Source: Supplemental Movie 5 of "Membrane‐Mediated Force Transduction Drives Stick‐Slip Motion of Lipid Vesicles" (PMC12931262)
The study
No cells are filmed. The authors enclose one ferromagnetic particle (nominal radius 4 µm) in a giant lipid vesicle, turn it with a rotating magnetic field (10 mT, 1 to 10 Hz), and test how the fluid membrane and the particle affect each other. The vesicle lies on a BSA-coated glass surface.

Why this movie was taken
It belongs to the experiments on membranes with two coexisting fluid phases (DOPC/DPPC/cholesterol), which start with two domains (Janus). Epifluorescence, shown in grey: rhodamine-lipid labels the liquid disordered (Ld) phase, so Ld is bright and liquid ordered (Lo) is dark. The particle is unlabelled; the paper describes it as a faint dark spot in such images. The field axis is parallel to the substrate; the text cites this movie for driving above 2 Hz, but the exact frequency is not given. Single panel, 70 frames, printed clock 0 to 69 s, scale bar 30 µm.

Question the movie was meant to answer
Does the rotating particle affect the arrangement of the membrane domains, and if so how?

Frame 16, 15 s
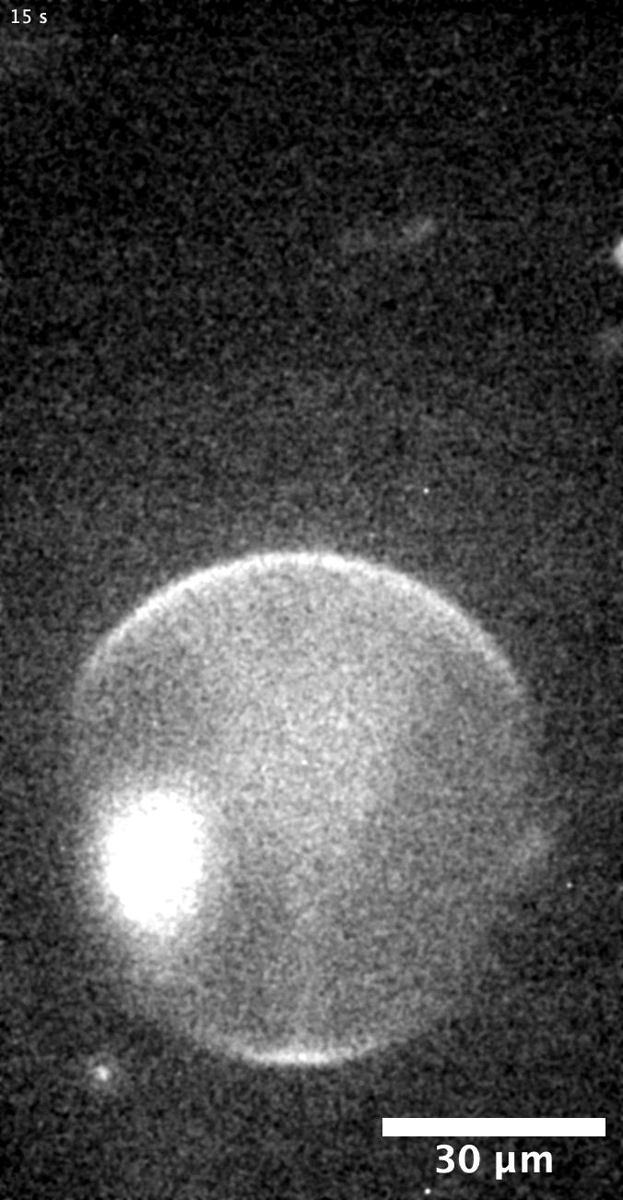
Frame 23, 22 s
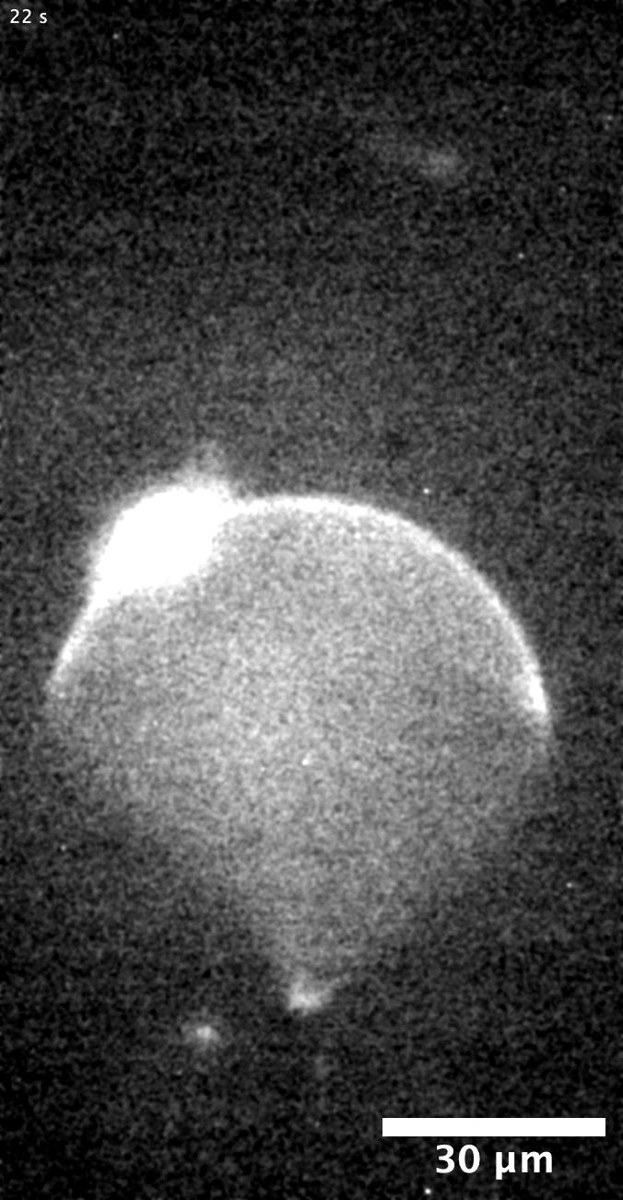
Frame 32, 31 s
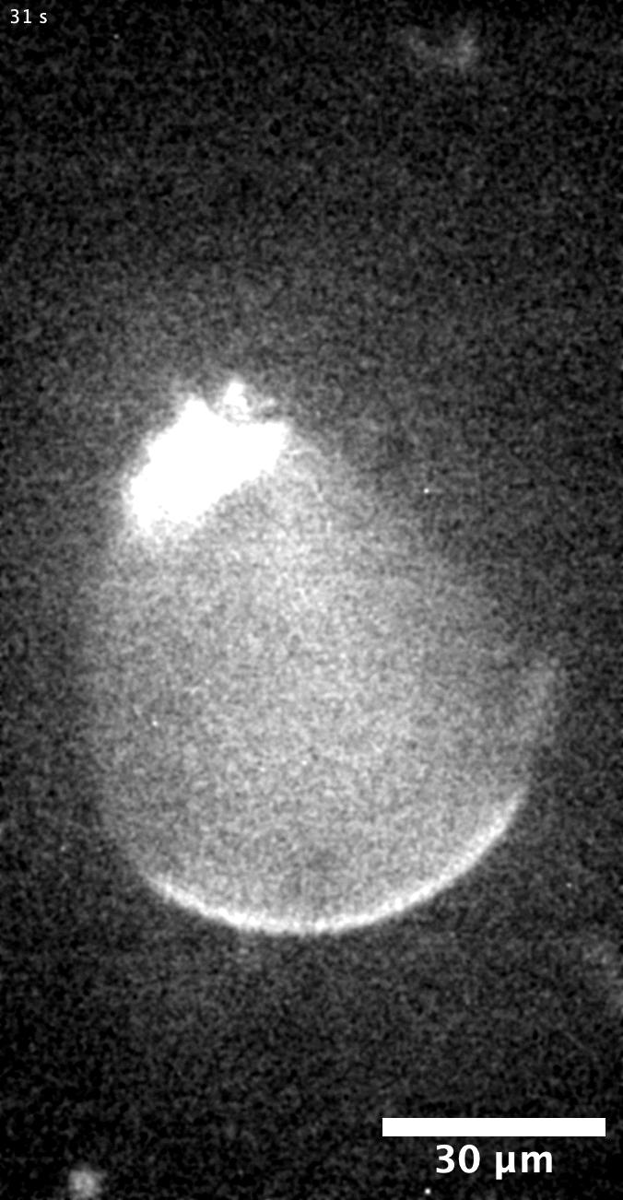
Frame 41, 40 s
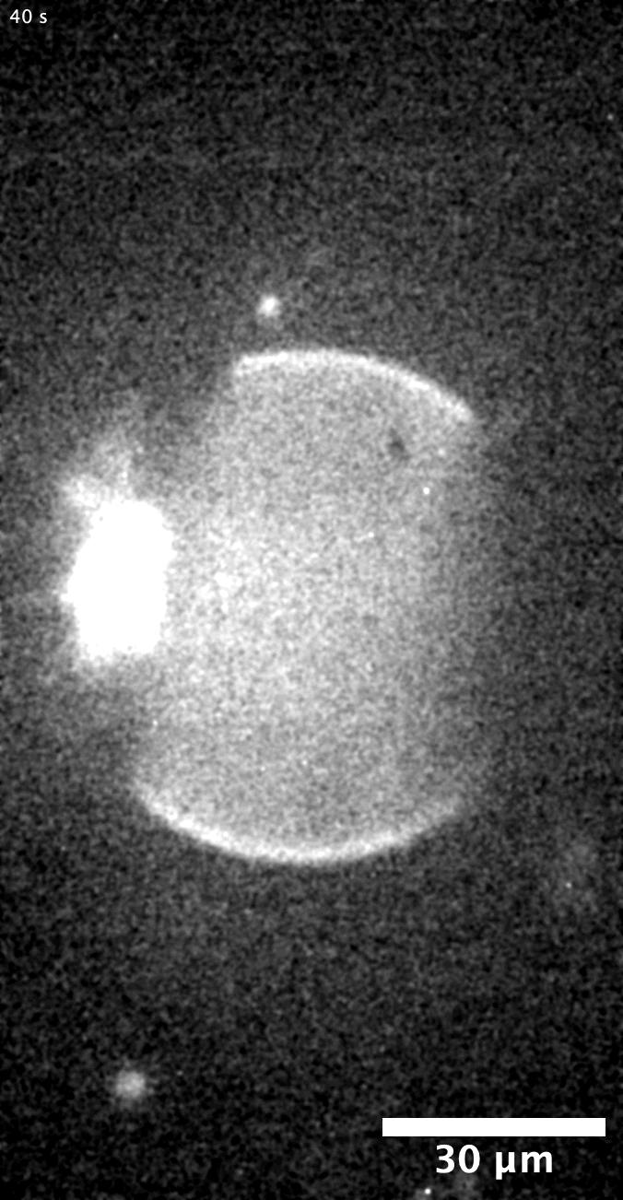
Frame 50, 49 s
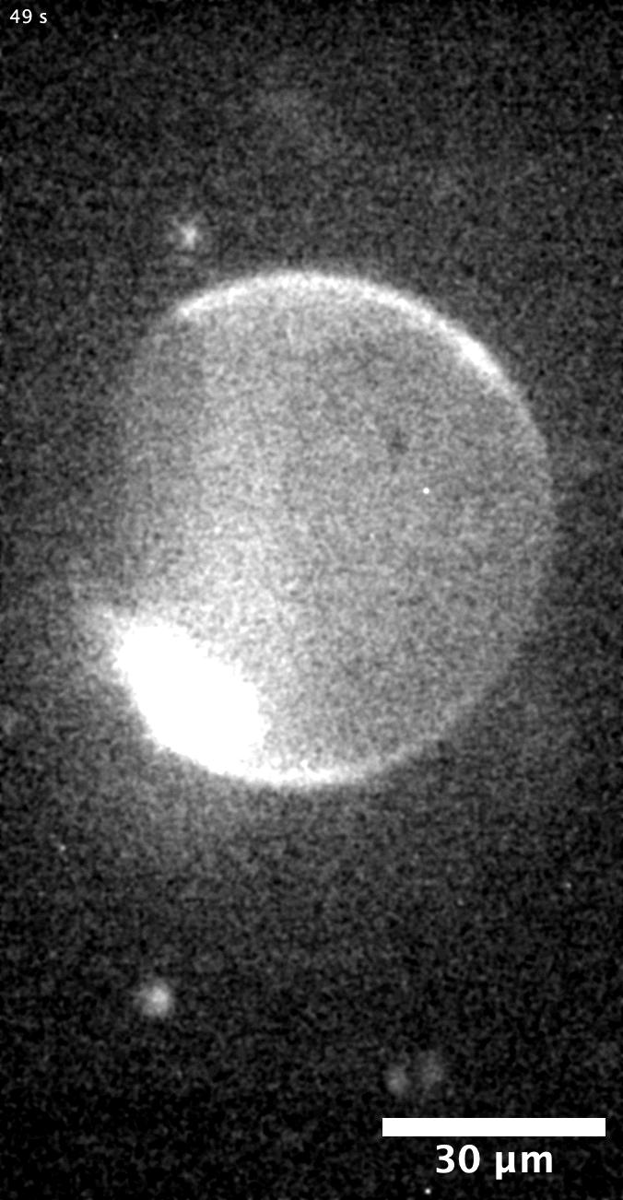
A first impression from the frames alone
Membrane flow looks like recirculating vortices, not simple turning about one side-to-side axis. Seen: the aggregate crosses a face toward the leading pole (about 13-19 s), sits at the upper rim (21-31 s), then slides back down the left flank while staying near the rim (about 33-47 s), and crosses a face upward again at 60-61 s. The small spot also descends along the opposite rim for several seconds, twice (about 25-37 s and 51-61 s). Established: in rigid rotation about an in-plane side-to-side axis, a rim point leaves the focal plane at once and never changes its lateral offset. The aggregate instead rises about 19 µm from the midline, descends about 25 µm from it, and rises again about 8 µm from it (my estimates from its saturated centre). Inference: the path is a loop around a stagnation point on one half of the vesicle, with fast flow across one face and slower return along both flanks, as in a vortex pair. This corrects the earlier reading that the flanks turn at 25 and 45 s because the two sides differ: the periods may only reflect different streamlines.

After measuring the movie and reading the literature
Vesicle skin flows instead of turning rigidly
In one lipid bubble driven by a spinning particle inside, a clump stuck to the skin drifts sideways as it circulates, as expected if the skin flows like a liquid and does not turn like a solid ball, which the authors already report and plot.

Does the skin of this vesicle turn like a solid ball when the enclosed particle is driven, or flow? What is missing comes first: there is no 3D position, the particle is not visible during driving, only one tracer could be measured, and no solid-membrane control movie exists. The mechanism is therefore not tested here.

The tracer is a large bright aggregate in one vesicle. I fitted the outline in every frame and expressed the aggregate relative to the centre. It rises about 15 µm left of the midline, sits at the upper rim, descends 22-24 µm from the midline, reaches the lower rim about 6 µm from it, and rises again at about 8 µm. It rises at 8-14 µm/s and descends at about 3 µm/s. A 19 µm lateral swing rules out rigid turning about a fixed side-to-side axis. A fixed tilted axis misses by at most 8-12 µm, comparable to the 12 µm clump, so it is disfavoured and not excluded.

Two measurements go against the reader. During the descent the aggregate is not near the rim: it lies at about 0.71 of the radius and is out of focus (edge gradient 9.1 against 12-13 at the rim), so it crosses a face. And the path does not close, since the two ascents differ. The small right-hand spot does linger on the rim twice by eye, but a point near a rotation pole would do so in rigid rotation, and my tracker failed on it.

The vortex inference is half earned. A loop on one face and a circuit round the whole side project almost alike; focus and plane fits do not separate them. The circuit takes about 45 s, whereas the particle in Movie 7 orbits in 3.8 s. If Movie 5 is comparable, the aggregate records an averaged drift.

Of three other movies opened, one shows the behaviour clearly (Movie 7, one tag measured), one weakly (Movie 4), and one has no tracer (Movie 6).

The source paper already states that defects trace vortex-like paths by local flow and not rigid rotation, and plots them over theoretical streamlines. Only the aggregate track in Movie 5 is unplotted. One loose end is in Movie 7: one tag keeps swinging laterally after the particle parks at the pole, where the text describes circles parallel to the equator; it rests on one overlaid tag.

Verdict: non-rigid motion is well supported and already reported; the flow pattern cannot be told from this movie.

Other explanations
1. Rigid rotation about a fixed side-to-side axis. For: same up/down sense; a point near the pole naturally stays near the rim, so the small spot's rim residence does not refute it. Against: the 0.55 R lateral swing. About 0.03.
2. Rigid rotation about a tilted or slowly moving axis. For: plane residuals are no larger than the clump, and a moving axis is not excluded by one tracer. Against: the right side repeats at about 25 s and the left at about 45 s, though the spot periods are by eye. About 0.09.
3. Apparent shift from saturation, aggregate pose or fit error. Explains part of the 0.1 R scatter, not the whole swing. About 0.03 as sole cause.
4. The clump pushed by the particle or sliding relative to the membrane. A dark, roughly particle-sized notch lies beside it after the stop (frames 63-70). Not excluded as a contribution, about 0.15, compatible with membrane flow elsewhere.
5. Within the flow explanation, one-face stagnation point against circulation round the side pole: undecided, about 0.5 each.

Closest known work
PMC12931262 (source; opened): same claim, same system, with vortex-like defect tracks and theory; differs only in using defects in another vesicle and a short time (Figure 6A is stamped 5.3 s). Left as new: only the measured path of this aggregate in Movie 5, a further example. PMC12407311 (passages opened): a magnetic cluster rotating inside an oil droplet, with surface velocity depending on cluster position, contrasted with a solid roller; a droplet, not a bilayer. The source cites earlier work on vesicle flow and point-force membrane theory (its refs 13-23), which I did not open; four searches gave nothing closer in the open part of PubMed Central.

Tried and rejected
A free-radius circle fit locked onto the domain arc in several frames (R 228) and was replaced. Focus does not give the sign of z: ascent and descent are similarly blurred. Same-face and opposite-face plane fits do not discriminate (Movie 7). Automatic tracking of the small spot failed. The Movie 4 centroid merges debris pieces. The black defect tag in Movie 7 was watched but not tracked. A check gave no output and a check crashed partway.

